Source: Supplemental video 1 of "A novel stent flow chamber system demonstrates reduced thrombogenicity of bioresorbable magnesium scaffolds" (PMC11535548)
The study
The authors cut coronary stents and magnesium scaffolds in half, embed each half in a channel slide sealed with a glass coverslip, and pump human platelet-rich plasma (from donor buffy coats) through it to compare how platelets interact with the device materials. The three devices share one design, with struts 150 µm wide and thick.

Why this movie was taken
It is one of two live views of platelet flow at different places on the device; this one is probably where the strut crown meets the glass coverslip. It is a single-panel view from a colour camera on an inverted Nikon Eclipse Ts2R microscope. No fluorescent marker is mentioned for the live videos. The experiments used a shear stress of 10 dyn/cm² for 2 h. Which device is filmed, the frame interval and the scale are not stated.

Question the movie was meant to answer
How do platelets move around the strut at this location under flow?

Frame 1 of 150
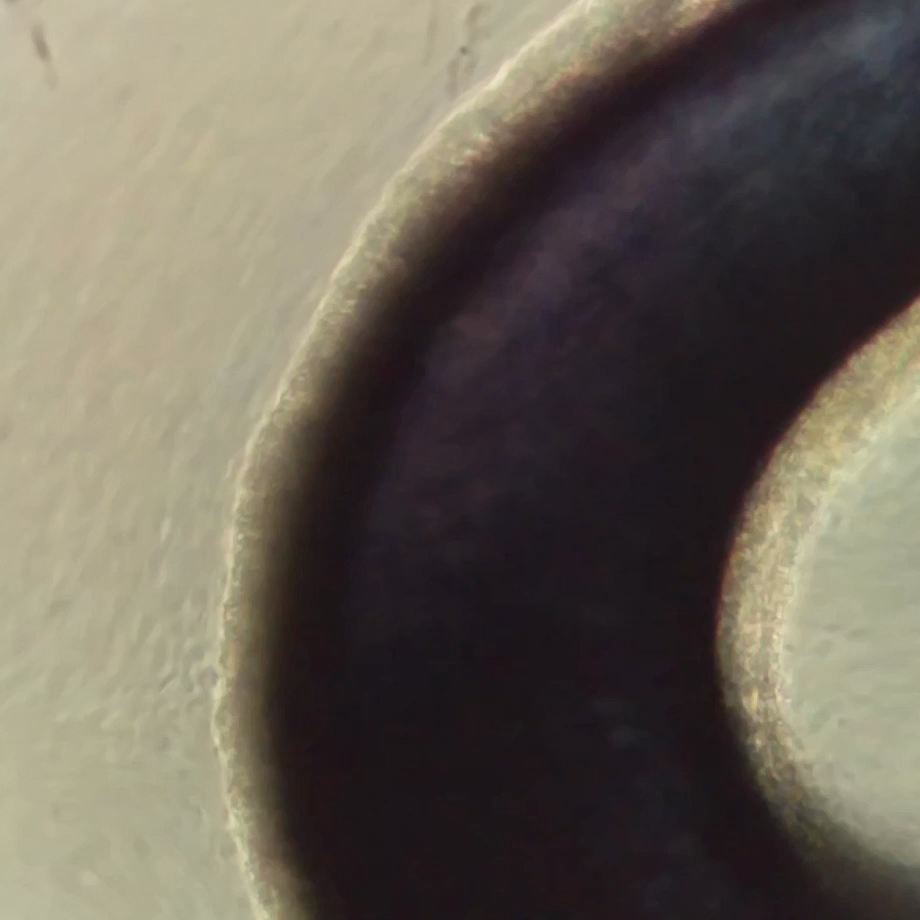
Human platelets in plasma are being pumped past a curved strut, probably the crown of a half-embedded stent or scaffold where it meets the coverslip. Platelets are anucleate discs about 2–3 µm across, so the 150 µm strut is a large obstacle to them. In other flow systems, foreign material quickly adsorbs plasma proteins such as fibrinogen; platelets bind these through integrin αIIbβ3, activate, spread, and recruit others through released ADP and thromboxane. Flow sets how often platelets reach the surface and whether they stay: it delivers cells but also pulls at weak bonds, while sheltered recesses let them linger. The experiment asks how the strut reshapes those paths.

At this moment the opaque strut blocks transmitted light, and the unlabelled plasma on both sides carries a fine, faintly streaked texture, consistent with many suspended platelets that differ little from plasma in refractive index. No large aggregate is evident outside the crown or in its concavity. A granular rim lines both strut edges; it could be adherent platelets, but embedding material, a device coating or light refracted at the edge would look similar. A single frame cannot separate moving from attached cells, so flow direction and adhesion remain open.

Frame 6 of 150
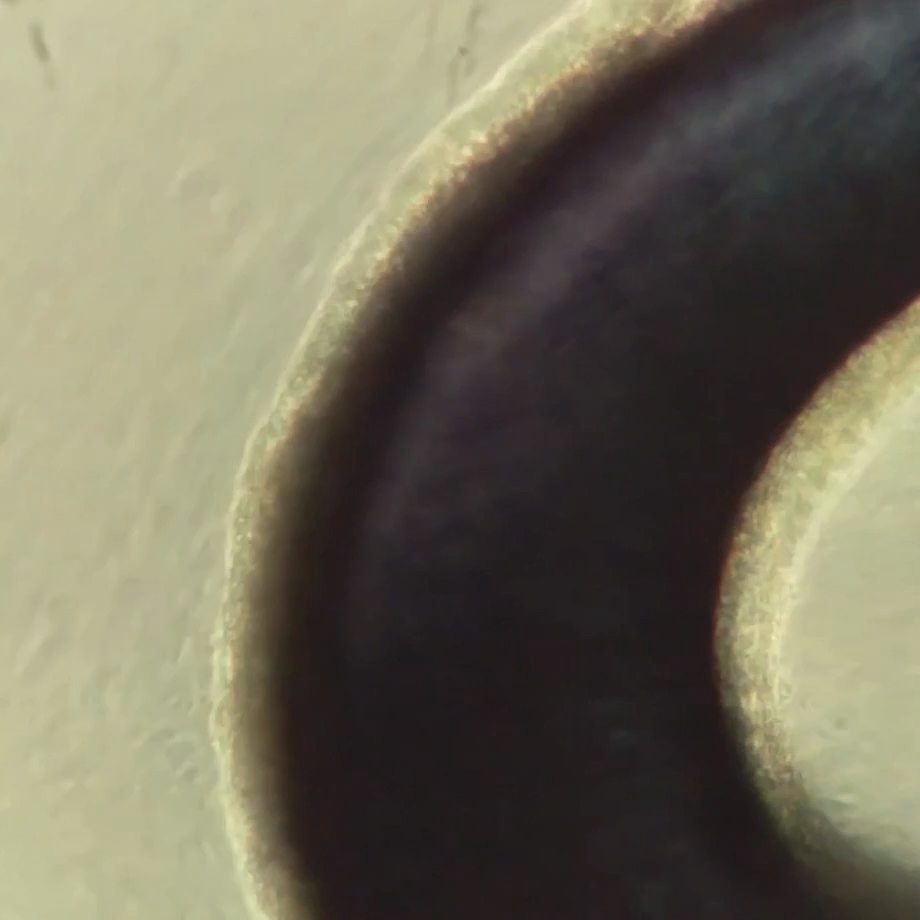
The platelets outside the crown are being carried past the strut rather than settling on it. Their fine texture is rearranged in every frame, while a few dark specks near the outer edge hold their places and so are probably stuck to the coverslip or embedding material. Along the upper shoulder the streaks run roughly parallel to the strut, as expected if plasma, unable to cross the solid wall, turns and carries platelets around it. Beside the outermost bend and inside the concavity, small bodies look more compact and less drawn out. Platelets there may be moving more slowly, since flow weakens at a stagnation point and in a sheltered recess, but differences in focal depth could look the same.

The rim keeps its outline and width, so no platelet layer is visibly building up. Its brighter grain now comes with a field-wide brightness shift, so it is not evidence of new adhesion. Flow direction remains unresolved because individual platelets cannot be matched between frames.

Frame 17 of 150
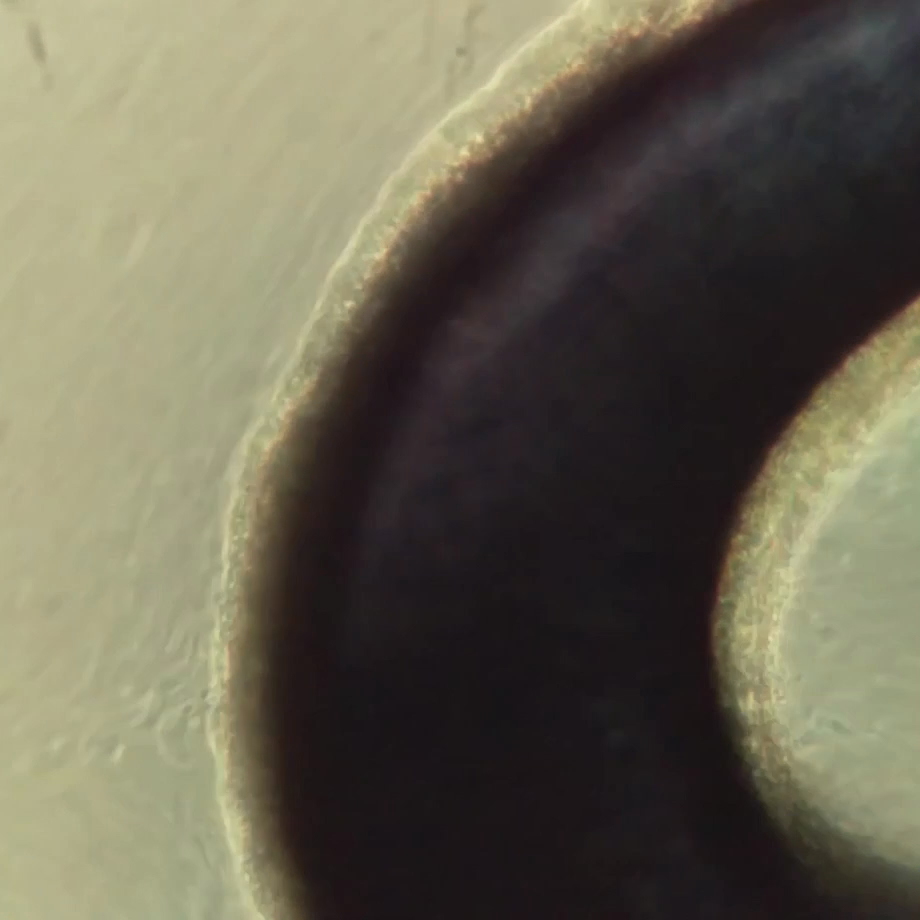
Platelets keep streaming around the crown, and the first usable sign of flow direction comes from the far side of the outermost bend. A bright streak lies along the other arm of the crown in one frame; in the next, what is probably the same body lies about 30 µm nearer the level of the bend and farther from the strut, if the strut is 150 µm wide here. Its long axis has tilted outward too, so plasma on that arm seems to run toward the bend and then leave the wall. One pair of positions makes this tentative.

Along the upper shoulder, platelet texture is drawn into long diagonal streaks nearly parallel to the strut. Beside the bend, platelet-sized bodies have compact, distinct outlines. If the streaks are motion blur, platelets cross the shoulder quickly and slow at the bend. The contrast persists through the interval, which favours a stagnation zone, though focal depth could contribute.

The bodies at the bend are rearranged between frames, so they linger rather than stick firmly. Longer residence would probably give platelets more chance to bind adsorbed fibrinogen, but the rim neither thickens nor gains a visible aggregate.

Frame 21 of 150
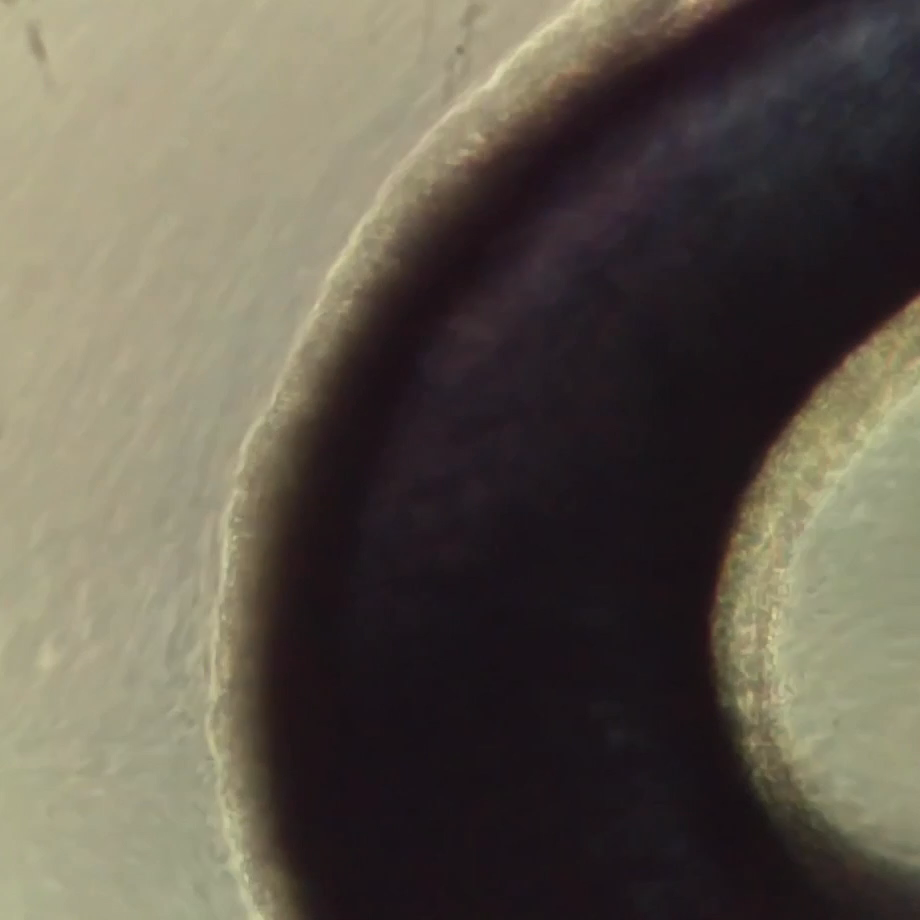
Platelets appear to be swept along the shoulder toward the outermost bend, slowing as they go. One bright body outside the strut can be followed: it starts level with the shoulder and nears the level of the bend in successively shorter steps, about 32, 30 and then 22 µm per frame if the strut is 150 µm wide here. With the streak seen earlier on the other arm, this suggests that plasma from both arms converges on the bend and leaves the wall there, as it would on the downstream side of an obstacle. The body looks larger than a single platelet, so it may be a small clump or an out-of-focus cell, and its slowing could partly reflect depth in the channel.

The compact bodies that lay beside the bend do not hold their places, and few remain distinct. They have moved on or left focus, which argues against firm integrin-mediated adhesion there. The rim keeps its width; its grain on the shoulder softens as image tone shifts, so this does not show platelets detaching.

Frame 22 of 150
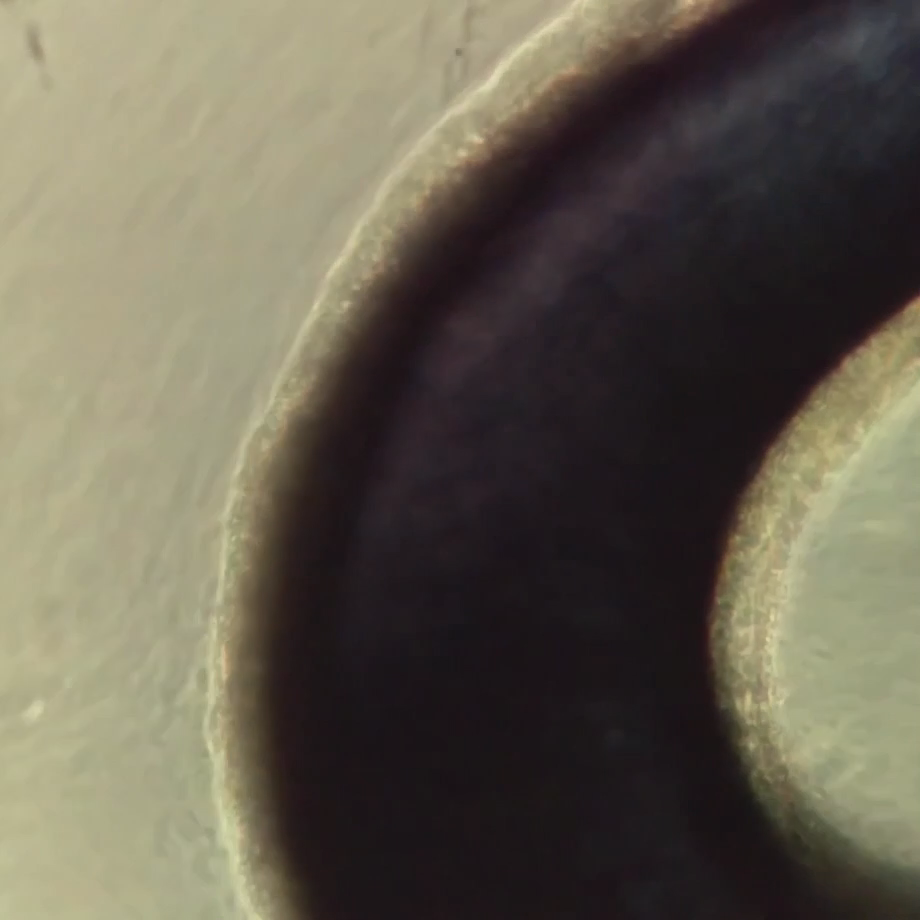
The flow keeps carrying platelets past the outermost bend and slightly away from the wall. The bright body followed earlier moves on in the same direction and drifts outward from the strut, supporting the tentative flow direction and the idea that plasma leaves the wall here. If the strut is 150 µm wide in this view, the body is roughly 6 µm long and moved about 15 µm in one frame, so it is probably a small platelet clump or a residual leukocyte rather than a single platelet. It also looks sharper and more compact, so it has probably shifted toward the focal plane; its speed may therefore reflect depth as well as position.

Around it, the finer platelet texture is rearranged both beside the bend and in the concavity, while the dark specks at the upper shoulder stay put. The rim does not thicken, so there is still no sign of lasting capture on the strut edge.

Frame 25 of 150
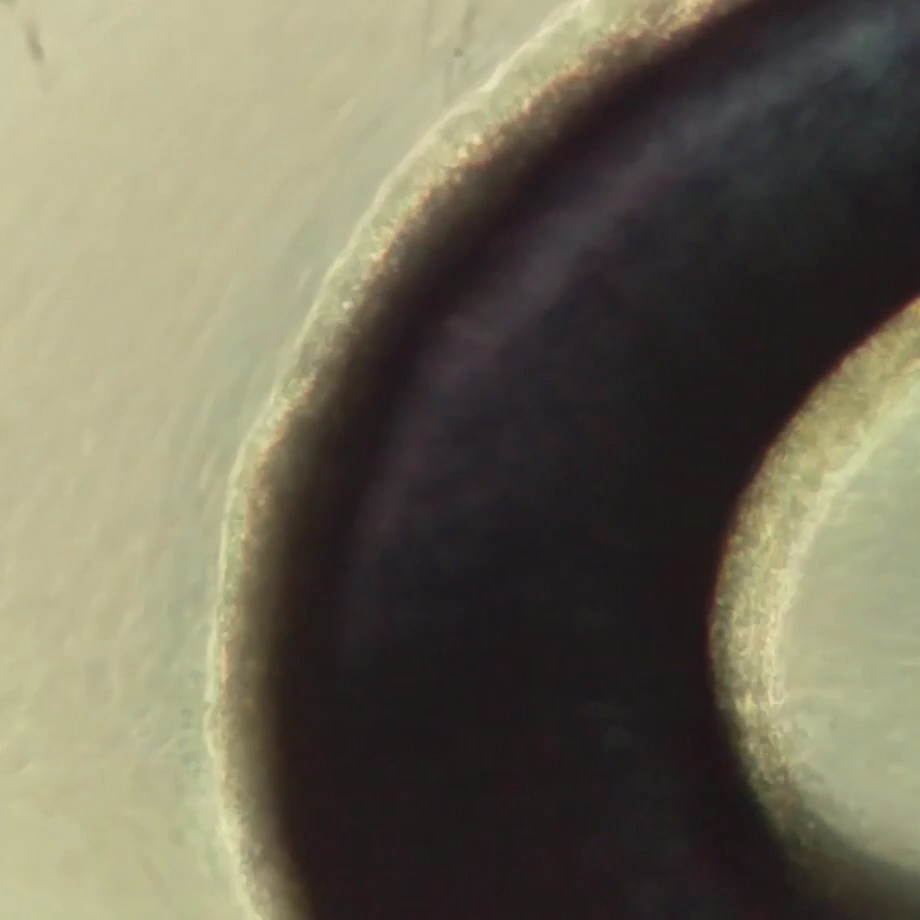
Platelets are still being carried around the crown without visible capture. The bright body continues past the outermost bend, drifting away from the strut, then leaves the field. Its last measurable step is about 13 µm if the strut is 150 µm wide here, against 16 µm just before and more than 30 µm beside the shoulder, so it slowed all the way. That fits plasma decelerating where it leaves the crown, although the body's depth is unknown. It was leaving when last seen, and nothing suggests that it attached.

Along the shoulder, faint streaks now curve close to the wall, consistent with platelets following plasma around the strut. In the concavity, platelet texture has also become more drawn out, so this recess may not be as still as its compact bodies suggested, although focus could contribute.

The rim's brightest grains keep their positions while the streaks beside them change. They are therefore fixed material, either previously attached platelets or coating or embedding material, and their brightening with image tone does not indicate new adhesion.

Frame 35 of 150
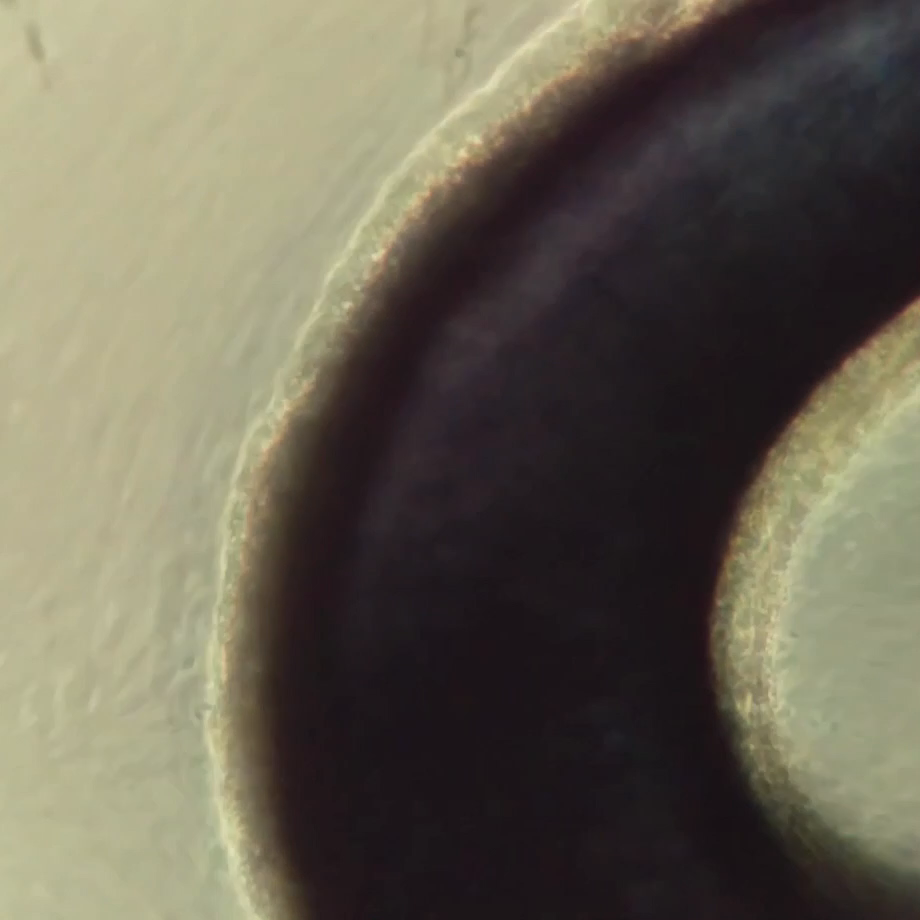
Plasma keeps exchanging platelets through the concavity, so this recess is neither still nor trapping cells. Along its upper part the platelet texture advances obliquely toward the inner wall, by about 8 µm per frame if the strut is 150 µm wide here. Deeper in the recess, faint streaks run crosswise to the wall, as expected if platelets are carried in the same sense. Because the wall is solid, the plasma must then turn aside or rise over the strut; the view cannot show which. Later, small compact bodies replace the streaks, but they are rearranged between frames, so they are passing through.

The change from streaks to compact bodies could mean slower flow, perhaps from pump pulsation, but altered focus or exposure would look the same. One faint dark speck in the recess, about 3 µm across, has kept its place beside the strut since the clip began. It may be a platelet attached beforehand or debris, and nothing gathers on it.

Outside the bend, platelet texture is also continually renewed. Neither rim thickens, so lasting adhesion remains undetected.

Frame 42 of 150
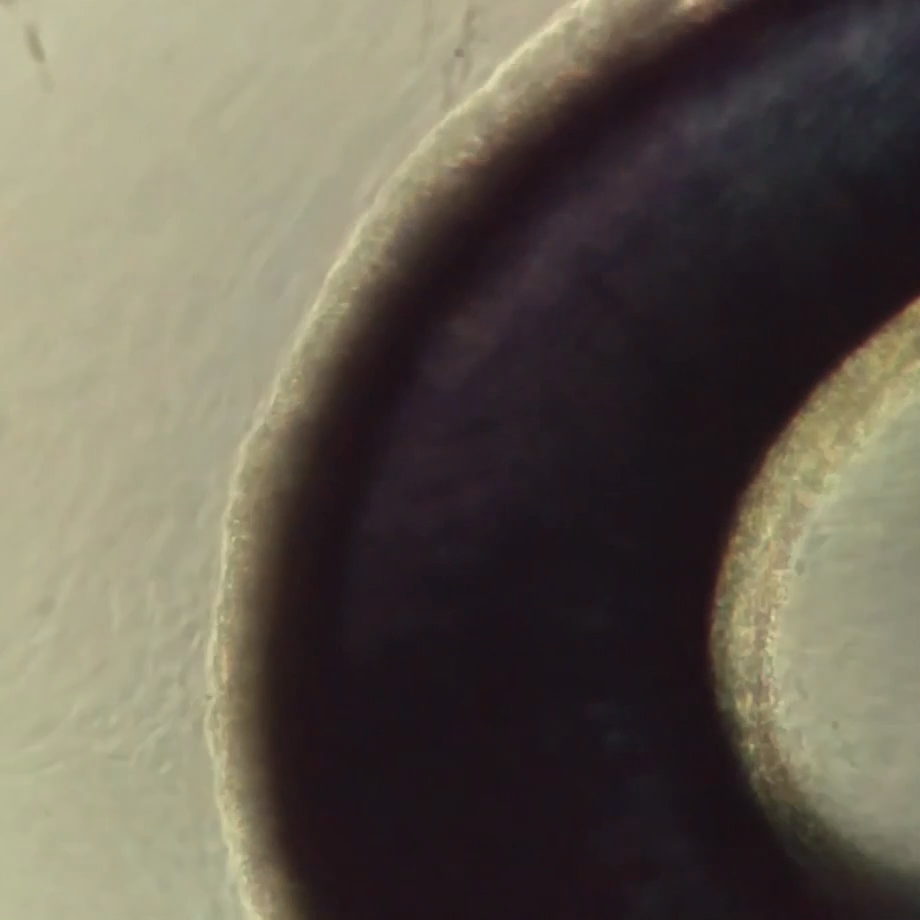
Platelets keep streaming past both faces of the crown without visible capture. In the concavity, a small bright body can be followed early on toward the inner wall, moving obliquely by about 7 µm per frame if the strut is 150 µm wide here; the texture around it drifts the same way. The crosswise streaks that return afterward are therefore probably platelets carried toward this wall. Late in the interval, several dark, platelet-sized bodies lie against the inner wall, but most are rearranged or gone one frame later, so this is brief near-wall crowding, not adhesion. The fixed dark speck beyond them keeps its place.

Outside the bend, fine texture beside the wall is rearranged from frame to frame. Some of it forms faint, wavy arcs farther out, which fits plasma turning there.

The shoulder rim loses its bright grain gradually, while its outer outline stays in place and a fixed dark speck nearby becomes crisper. A small focus or illumination change explains this better than detachment of a platelet layer. The rim neither widens nor grows an aggregate; isolated attached platelets could still go unseen.

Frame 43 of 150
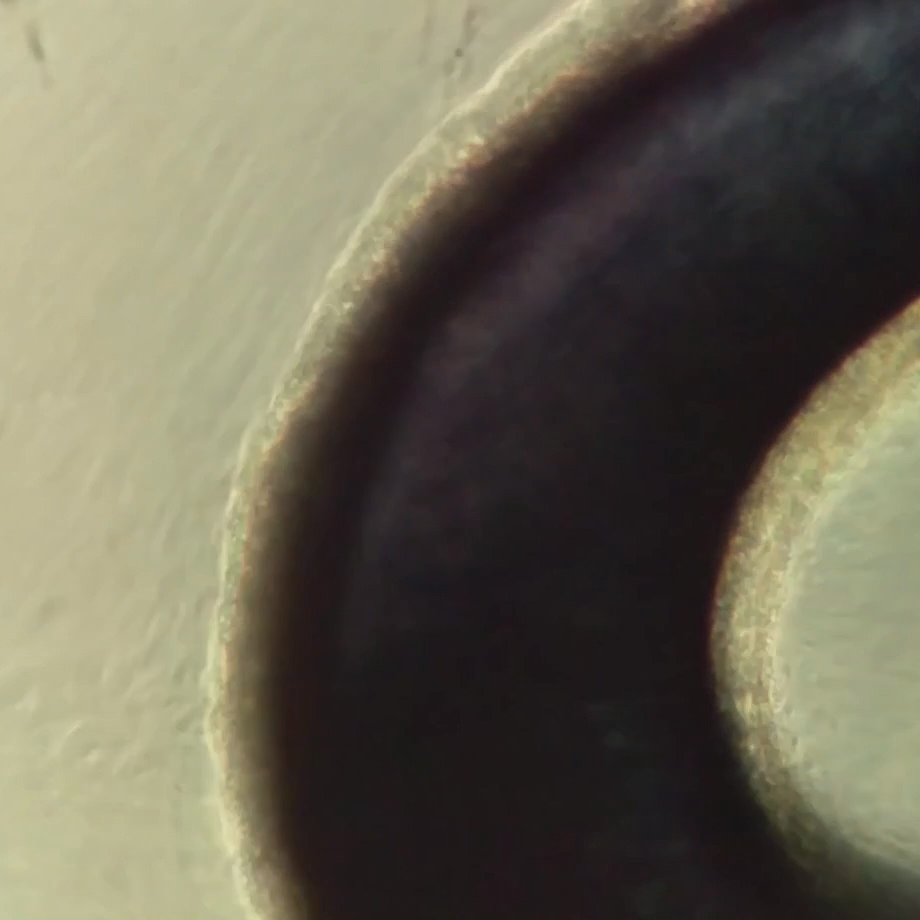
Platelets keep streaming around the crown, and nothing is visibly captured in this single step. Along the shoulder, their texture is again drawn into long streaks nearly parallel to the strut, while the wavy arcs beside the bend have given way to a few short, bright bodies. Such rapid replacement fits platelets carried in plasma that runs fast along the wall and turns or slows at the bend.

The shoulder rim's bright grain returns within one frame as image tone shifts, with its outline unchanged. Platelets could hardly rebuild a layer so quickly, so this strengthens the view that the earlier fading was optical rather than detachment.

In the concavity, faint crosswise streaks persist, and the fixed dark speck is paler but still darker than its surroundings at the same place. It has lost contrast as the image tone shifted, so its fading is not evidence of release.

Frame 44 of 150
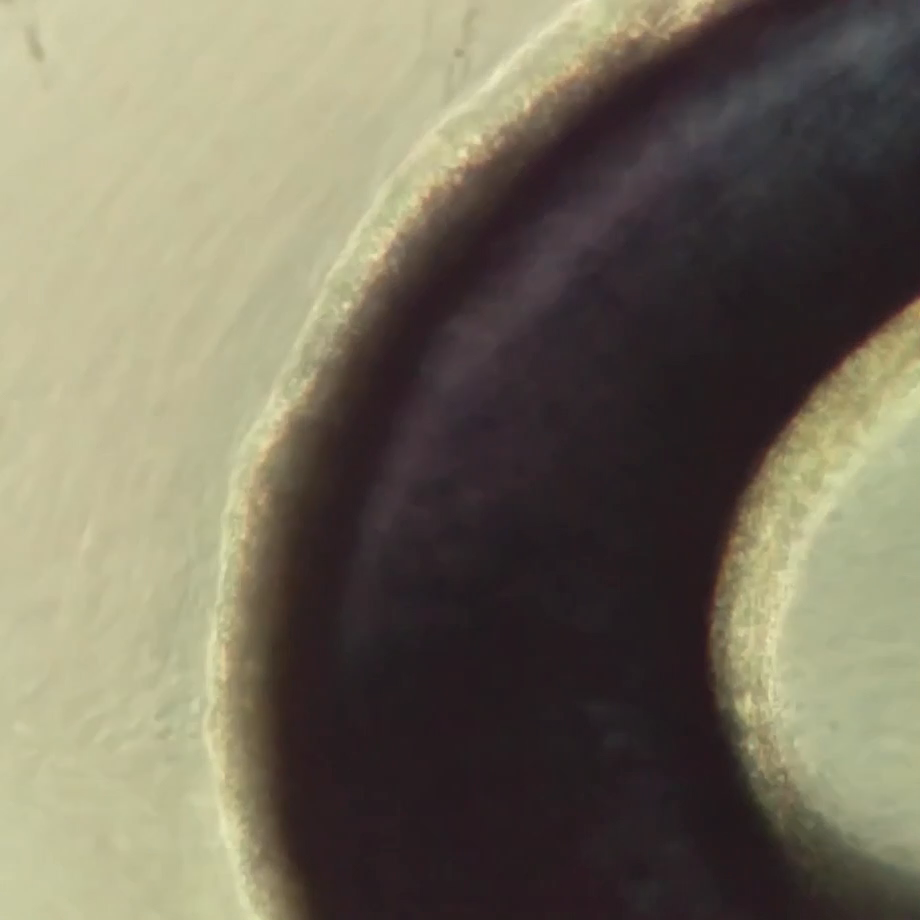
Platelets continue to pass the crown without visible capture. The short, bright bodies that lay just outside the bend are gone after one frame. Finer texture takes their place close to the wall, along with one faint, elongated body farther upstream, if the tentative flow direction is right. None can be matched between the two frames, so the bodies were transient and show no sign of firm adhesion. Along the shoulder, the streaks stay roughly parallel to the strut but become fainter and smoother. Faster platelets would blur this way, but the accompanying shift in image tone could also lower their contrast, so a change in speed is not established.

Within the shoulder rim, individual bright grains keep their positions while the overall brightness changes, so they are fixed material rather than passing platelets. The rim's outline is unchanged. The concavity shows faint crosswise texture and the fixed dark speck, distinct again at its old place, with no aggregate around it.

